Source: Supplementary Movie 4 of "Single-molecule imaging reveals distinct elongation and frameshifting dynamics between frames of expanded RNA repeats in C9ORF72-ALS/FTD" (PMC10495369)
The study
The authors use single-molecule imaging in living human U-2 OS cells to study how the expanded GGGGCC repeat RNA of C9ORF72 (linked to ALS/FTD) is translated in its different reading frames.

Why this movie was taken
It is a control for a two-color translation assay. The cells stably express a readthrough reporter: an AUG-started HA-tag array, 70 GGGGCC repeats in the GA frame, and a SunTag array, all in one reading frame with no stop codon between them. Red: reporter mRNA (MS2 coat protein-RFP), tethered to the cell membrane for long tracking. Magenta (HA): HA-tag peptide, bound by an anti-HA antibody fragment with HaloTag. Green (ST): SunTag peptide, bound by scFv-sfGFP. Left: merge of all channels; right: single channels, apparently of the boxed area. TIRF imaging; green and magenta every 5 s, red every 15 s. Clock (min:s) runs 00:00 to 05:00, an excerpt of a 30 min recording. Scale bar drawn; length not confirmed (5 µm in related movies).

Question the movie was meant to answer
Which tag signals are seen at individual mRNAs of this reporter, and how do they behave over time?

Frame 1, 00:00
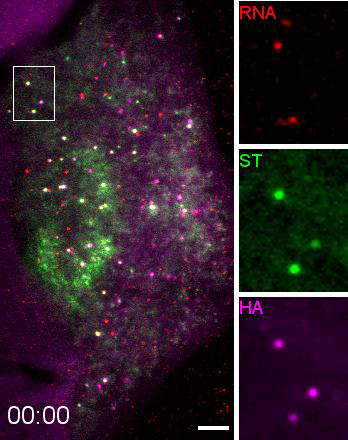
Each reporter mRNA is held at the membrane of a living U-2 OS cell, where ribosomes can turn it into a stationary site of peptide synthesis. A ribosome starting at the AUG makes the HA array first, then decodes 70 GGGGCC repeats as poly-GA, then makes SunTag. Antibody probes bind the epitopes as they leave the ribosome, so HA reports initiation and early elongation, while SunTag reports ribosomes that have crossed the repeat in frame. Both tags stay on one chain until release, so an intact readthrough site should carry both. The test is whether they do, and for how long.

Translation is already under way: many spots across the cell combine HA and SunTag, several with RNA. In the boxed area, two mRNAs carry both tags, the lower with weaker HA. A third site has strong HA, weak SunTag and barely detectable RNA; it may be an mRNA whose ribosomes are mostly upstream of SunTag, or a released protein. Another mRNA, near the top, lacks both tags and is probably not translating now. HA-dominant spots elsewhere suggest similar variety. The broad SunTag-probe haze over an oval region is probably unbound scFv in or around the nucleus, not translation.

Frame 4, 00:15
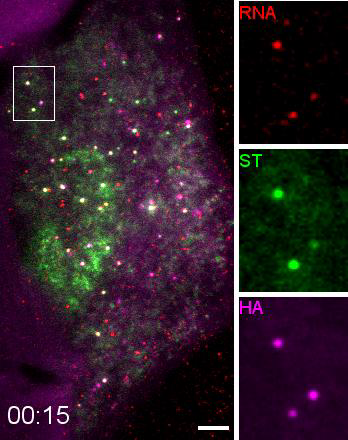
The translating mRNAs keep their nascent chains over these 15 s. At the lower boxed site, RNA, HA and SunTag shift together by a small distance, as expected if both tags are on peptides still held by ribosomes on one mRNA. The upper site also keeps all three signals.

The third site now shows clear RNA under its strong HA and weak SunTag, which makes the earlier released-protein idea less likely. Its ribosomes are probably mostly upstream of SunTag, although some may have stalled or lost frame in the repeat. The RNA probably became visible by moving deeper into the TIRF field or through fluctuating MS2 coat protein signal, rather than by arriving anew. The mRNA near the top, still tagless, has dimmed but remains visible; this does not show decay.

The tag intensities barely change, although SunTag at the upper and lower sites already fills the display range, so modest gains or losses would be hidden. At the 2–6 amino acids per second reported for human-cell reporters (PMC13090027), 15 s covers only a small part of this long reading frame.

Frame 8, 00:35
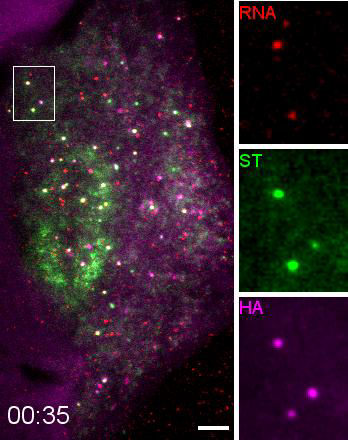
The boxed ribosomes keep their nascent chains on the mRNA: the upper and lower sites still carry HA and SunTag together, and neither tag changes beyond flicker. This continued overlap fits intact chains that have crossed the repeat in frame, but no new round of initiation or release can be identified in 20 s.

The HA-strong third site has lost detectable RNA, seen in the 00:15 RNA image but not the one from 00:30, while its HA and weak SunTag remain almost in place. If this were a polysome falling apart, its chains should disperse and HA should drop. The compact, strong HA therefore favours several chains still held on an mRNA that MS2 coat protein reports only intermittently, although a slow protein cluster remains possible. The tagless RNA near the top has become slightly clearer again, still without tags, which supports fading by detection rather than decay.

Outside the box, a bright particle carrying both tags, stationary above the oval region's edge until 00:30, jumps about half a scale bar by 00:35. Its tags leave together, so intact readthrough chains are being carried along, either on a mobile mRNA or as protein.

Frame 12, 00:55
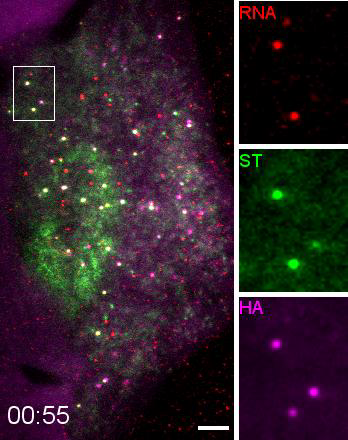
The boxed ribosomes keep their chains on the mRNA: the upper and lower sites hold HA and SunTag together for another 20 s, with no clear burst or loss of either tag. The lower site's RNA brightens in its single new image, while its tags do not. That points to fluctuating MS2 coat protein signal rather than movement through the TIRF field, which should change all three channels, so my earlier depth explanation for the third site's RNA now looks weaker.

That third site keeps its strong HA, with RNA again barely detectable. Its SunTag flickers without a clear trend, so there is no evidence of release.

The mobile two-tag particle probably completes its move: the spot in transit at 00:35 is gone by 00:40, and one of similar brightness sits beside the oval region, about one scale bar further on, and stays. The RNA image from 00:30 shows signal at the place it left, and the 00:45 image does not, so the particle may be a translating mRNA that slipped its tether and carried its chains with it. Five seconds is too short to synthesise both arrays afresh.

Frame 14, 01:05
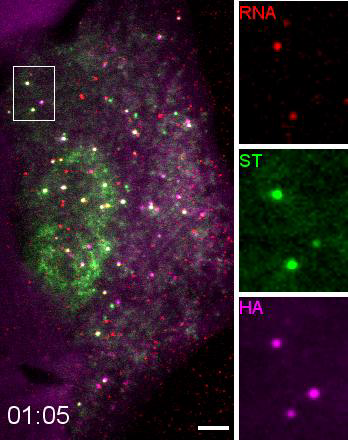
The boxed ribosomes still hold their nascent chains: HA and SunTag persist at the upper and lower sites, and at the lower one both make the same slight sideways shift, as expected for epitopes on shared, mRNA-bound chains. The lower site's RNA dims again while its tags hold steady, supporting fluctuating MS2 coat protein signal over movement in depth. The third site keeps strong HA and weak SunTag without clear RNA, so it shows no sign of its ribosomes filling the SunTag region.

A bright two-tag site in the cytoplasm above the oval region loses about 40% of both tags between 00:55 and 01:05, while the RNA image from 01:00 still shows RNA there. Ribosomes finishing and releasing complete chains would lower HA and SunTag together like this, but so would the whole complex sinking out of the TIRF field after that RNA image. Elsewhere, a two-tag spot appears within 5 s, too fast for new synthesis, so it probably moved into view.

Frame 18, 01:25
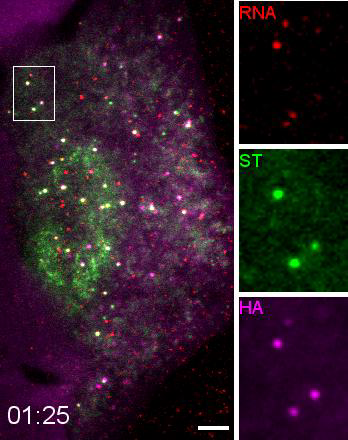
The third boxed site may have ribosomes moving from the repeat into SunTag. Its weak SunTag strengthens from 01:15 to 01:25, while HA holds or falls slightly. That order fits chains already carrying HA that have crossed poly-GA in frame and are now adding SunTag epitopes, although the rise is small, close to earlier flicker, and could partly reflect probe binding. A faint RNA signal returns there in the 01:15 image, supporting an mRNA underneath.

The tagless mRNA near the top is probably starting translation: its RNA brightens at 01:15, and HA at the same place climbs from near background at 01:05 to well above it by 01:25, with SunTag only at the limit of detection. HA before SunTag is the order expected from the first ribosomes entering at the AUG.

The upper and lower sites retain both tags, so their nascent chains remain held.

The dimming two-tag site above the oval region falls to about 15% of its earlier level in both tags by 01:15, and its RNA is gone from that image too. Losing mRNA and chains together points to the complex leaving the TIRF field or its tether rather than peptide release alone.

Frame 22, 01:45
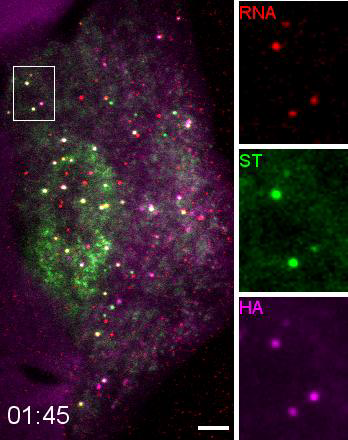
The mRNA near the top has most likely begun translating. HA grows there to a peak near 01:40 and then settles, and SunTag emerges between 01:20 and 01:45, after HA. This is the order expected from one or a few ribosomes that made HA, crossed poly-GA in frame and are starting SunTag. The lag of roughly 15–30 s is short but possible for 140 GA residues at the upper end of 2–6 amino acids per second (PMC13090027), and detection limits blur both onsets.

The third boxed site gives firmer evidence that its HA-bearing chains are held on an mRNA: RNA is visible at 01:30 and stronger at 01:45, while HA stays strong. Its SunTag, however, fades unevenly back to a weak signal, so my 01:25 reading of ribosomes moving into SunTag looks premature.

The upper and lower sites retain both tags, but the upper site's HA is now more than a quarter below its starting level, through fewer HA-bearing chains or probe bleaching; SunTag there is too bright on the display to compare. Beside the oval region, the mobile particle dims by about a fifth in both tags between 01:35 and 01:40, easily explained by a small change in depth.

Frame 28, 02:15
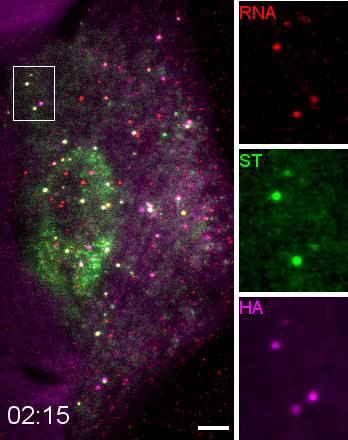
A translating mRNA apparently breaks away over the oval region. A bright site carrying both tags, in place since the start, suddenly streaks out along a line at 02:00–02:05, with HA, SunTag and RNA all drawn along it, leaving a spot of about a third of the brightness that still carries both tags. Peptide release would have left the RNA behind, so the mRNA probably lost its tether and took its chains with it; the remnant may be a second complex hidden under the first.

The boxed ribosomes keep their chains. At the lower site RNA, HA and SunTag drift together by about half a spot width, as expected if both tags are on one mRNA; the upper site also keeps both. The third site's RNA persists in the 02:00 and 02:15 images, beneath strong HA, and its SunTag is weaker than early in the movie. Slowing or frame loss in the repeat is plausible, but continual initiation replacing finishing ribosomes could also hold HA high.

The mRNA near the top keeps faint HA, and its SunTag is clearer by 02:15. In the lower cytoplasm, an HA-rich spot vanishes, either by moving away or releasing peptide.

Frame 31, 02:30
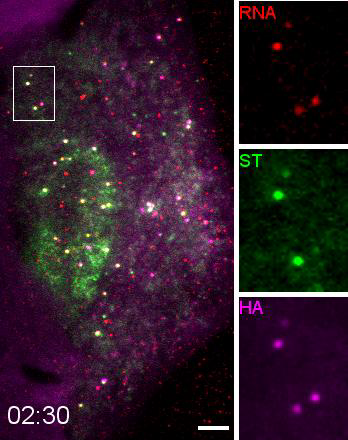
The boxed ribosomes keep their nascent chains for another 15 s, with no clear burst or release. The upper site retains RNA, HA and SunTag. The third site's RNA, present in every RNA image since 01:30, strengthens again at 02:30 under strong HA and weak, flickering SunTag. Its chains are therefore very probably held on an mRNA, with still no sign of the SunTag region filling.

At the lower site the RNA dims and sits slightly off-centre from its tags, which hold position and intensity. A loosely extended polysome, with MS2 loops and nascent chains some distance apart, could produce this, but a dim RNA spot is also poorly located. One image does not show that chains have left their mRNA.

The mRNA near the top now has SunTag clearly stronger than at 01:45, at the same place as faint, steady HA. Rising SunTag over constant HA fits chains with finished HA arrays adding SunTag. The second RNA seen beside it at 02:15 is gone, so it was a passing molecule or noise.

The mobile particle beside the oval region dims by about three quarters between 02:15 and 02:25, both tags together, so it probably sank within the TIRF field.

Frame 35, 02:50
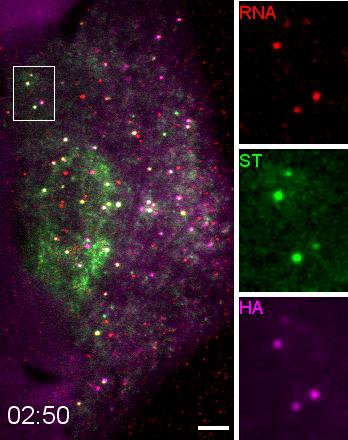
The third boxed site's chains again show some SunTag alongside their HA. SunTag is barely visible from 02:30 to 02:40 and is a distinct spot by 02:50, while HA stays strong over a bright RNA signal. In-frame ribosomes leaving the poly-GA stretch would do this, which argues against every ribosome stalling or losing frame, but the earlier rise faded, so this one must last.

The upper and lower sites keep both tags. The lower site's RNA recentres on them at 02:45, so its earlier offset was probably poor localisation. At the mRNA near the top SunTag keeps strengthening, to about twice its 01:45 level, over faint, unchanged HA, as if the same few chains are lengthening. A second RNA reappears beside it, so I dismissed that too firmly.

A particle with both tags but no clear RNA crosses the box edge only at 02:45, probably a released full-length protein. Beside the oval region, the dimmed two-tag particle regains its brightness between 02:35 and 02:40, too fast for synthesising both arrays, so intact chains probably rose back into the TIRF field; RNA signal in the 02:45 image hints that an mRNA is with them.

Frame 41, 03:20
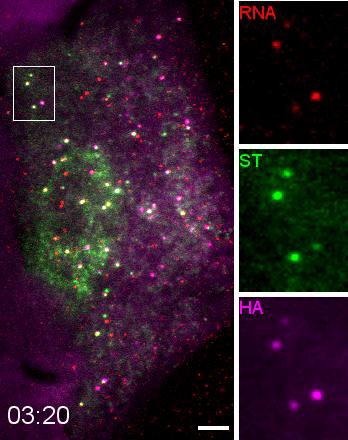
The mRNA near the top is filling its SunTag: the signal rises steadily across these 30 s, to about three times its 01:45 level, while HA stays faint and flat. Chains that already carry complete HA arrays and are elongating through SunTag would do exactly this, and new ribosomes joining from the AUG would be expected to raise HA as well.

The upper and lower sites hold both tags. The upper site's HA is now about 40% below its start, while the third site's does not fall, so uniform bleaching is not a full explanation, though the third site's HA is too bright on the display to be a strict control. Less frequent initiation on the upper mRNA is possible. The lower site's RNA dims again without tag loss, another sign that MS2 coat protein signal is a poor guide to translation. The third site's SunTag lasts but stays weak over bright RNA, so a few chains have probably crossed the repeat without a wave leaving poly-GA.

At the edge of the oval region, the two-tag particle shifts by about a third of a scale bar between 02:55 and 03:05, then creeps further. Its tags travel together; whether it is a loosely tethered polysome or released protein is unclear.

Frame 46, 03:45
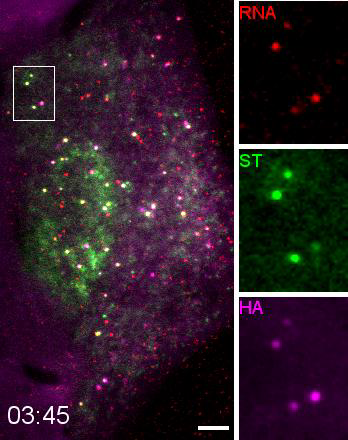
The two-tag particle at the edge of the oval region gives a useful test: at 03:35 its HA halves and its SunTag falls by about a fifth, and both are back at 03:40, before it shifts by 03:45. Ribosomes could not rebuild epitopes that fast, so the chains were almost certainly intact and moved briefly in the TIRF field. While the tags are dim, RNA signal from the 03:30 image shows directly beneath them, separate from the neighbouring RNA. That favours a loosely tethered or untethered translating mRNA over released protein, although chance overlap is possible.

The boxed ribosomes keep their chains. The upper and lower sites hold both tags, while the lower site's RNA brightens at 03:30 and dims again at 03:45. The third site keeps strong HA with faint SunTag, so a mostly upstream or impeded ribosome population still fits.

The mRNA near the top continues to gain SunTag, with HA faint and only slightly higher, and RNA brightens beneath them at 03:30. The growth has now lasted about two minutes on one mRNA, as expected for a few in-frame chains elongating through a long epitope array.

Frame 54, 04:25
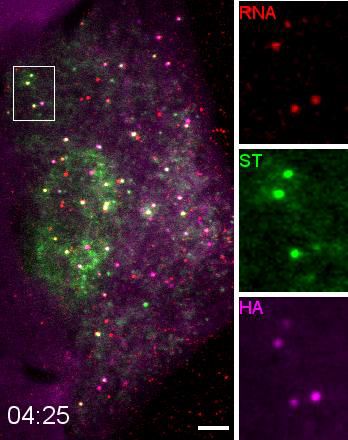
The mRNA near the top is nearing the end of a gradual SunTag rise: the gain slows after about 04:00, with clear RNA and HA still faint and steady. Chains that made HA first and have since filled their SunTag arrays explain this best. Because HA appeared before SunTag, initiation downstream of HA is an unlikely main cause of the imbalance; low HA-probe occupancy or a small number of chains is more likely.

The boxed ribosomes still hold their chains. At the lower and upper sites HA and SunTag shift together by a fraction of a spot width, as expected for epitopes on the same tethered chains, but the upper site's HA has fallen to about half its starting level. RNA at the lower site is bright again without a matching tag change, so MS2 coat protein fluctuation remains the simplest explanation. The third site's strong HA still sits over RNA, while SunTag flickers to barely visible; impeded or frame-losing ribosomes and ongoing initiation all remain possible.

In the lower cytoplasm a SunTag-rich particle with weak HA appears at 04:00–04:05 over RNA signal; by 04:10 a dim SunTag spot lies a short way off, and it is bright again at 04:25. It may be a mobile mRNA with mostly SunTag-rich chains, but its identity is uncertain.

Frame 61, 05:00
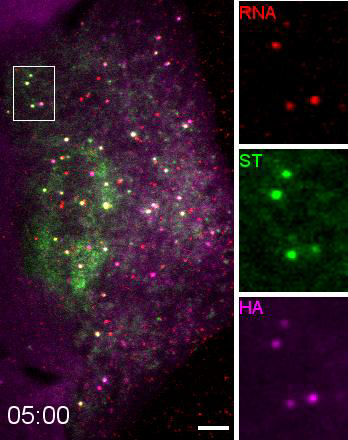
The boxed ribosomes keep their chains to the end of the excerpt. The lower site gives another co-movement test: RNA, HA and SunTag shift sideways together, farther than at neighbouring sites, so cell drift alone does not explain it.

The mRNA near the top holds its SunTag on a plateau, while its HA becomes modestly stronger at 04:40–05:00. New ribosomes entering from the AUG behind the first ones would add HA before SunTag in this way, though better HA-probe occupancy could do the same.

The third site's SunTag returns as a weak but distinct spot under strong HA. Some chains have probably crossed poly-GA in frame, but this still matches earlier flicker, so slow transit, frame loss and ongoing initiation remain unresolved.

The SunTag-rich particle in the lower cytoplasm shows clearer HA at 04:30, so it carries both tags. It stays near its position until 04:40, then drifts and fades, as expected for a mobile particle.

Over five minutes, sustained two-tag sites and one mRNA that gained HA before SunTag support in-frame readthrough, without proving every ribosome completes it.

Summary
Ribosomes starting at the AUG make the HA array, then poly-GA, then SunTag, so a chain that stays in frame carries both tags until release. MS2 coat protein marks the membrane-tethered mRNA. Translation was already under way at 00:00. The upper and lower boxed mRNAs kept both tags to 05:00. The lower site crept by more than a spot width while the upper barely moved, and its RNA, HA and SunTag travelled together. HA at the upper site fell by nearly half and at the lower by about a quarter, through fewer upstream ribosomes or probe bleaching; their SunTag was too bright on the display to compare. The third site kept strong HA and weak, flickering SunTag, over RNA that was present in every image from 01:30. The clearest change was at the mRNA near the top: tagless at first, it gained HA from about 01:05, then SunTag from about 01:20–01:45, and SunTag rose steadily to a plateau near 04:00 while HA stayed faint. This is the order expected when a silent mRNA begins translation. Outside the box, one two-tag complex streaked away at 02:00 with its RNA, and another moved about one and a half scale bars in 10 s, probably translating mRNAs slipping their tethers.

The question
Most bright HA spots also carry SunTag: about two-thirds to three-quarters of roughly 50 exceed the level at HA spots in the paper's frameshift control movie, whose boxed HA sites lack SunTag. The two displays may be scaled differently, so this is approximate, and not every spot is a confirmed mRNA. At the lower site, HA and SunTag steps match closely (correlation 0.94) and are unrelated to the upper site's, which argues against chance overlap. Signals at established sites mostly persist for minutes, with flicker and some HA loss, while one mRNA switches on in the order HA then SunTag. The ratio varies: the third site is HA-rich, and the mRNA near the top ends SunTag-rich. The excerpt does not show how many ribosomes complete the repeat, their exact speed, or a confirmed peptide release.

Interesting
1. The mRNA near the top shows HA first, then about 2.5 minutes of SunTag growth over steady HA. One or a few ribosomes moving through the frame explain this well, and reversible switching between silent and translating states is known for tethered mRNAs (PMC4889334). I am confident of the order and the growth, but not of the number of ribosomes. Puromycin should remove both tags, and calibration with single released proteins would count the chains.

2. The third site stays HA-rich for five minutes. Ribosomes may slow, stall or lose frame in the repeat, or frequent initiation may keep most upstream; unequal probe binding is another possibility. In the paper's harringtonine movie, GA sites had largely lost SunTag in the frame at ten minutes, so a permanent block in poly-GA would be unusual. Run-off while watching both tags would separate slow transit from frame loss and continued initiation.

3. RNA signal at the lower site rises and falls while its tags persist, and some moving two-tag particles carry RNA seen only when their tags dim or move away. MS2 coat protein occupancy or bleaching and exchange probably fluctuate, so RNA dimming is a poor sign of decay, and a two-tag particle without visible RNA need not be released protein. I am moderately sure. Labelling the mRNA independently, for example with PP7 loops, would test this.

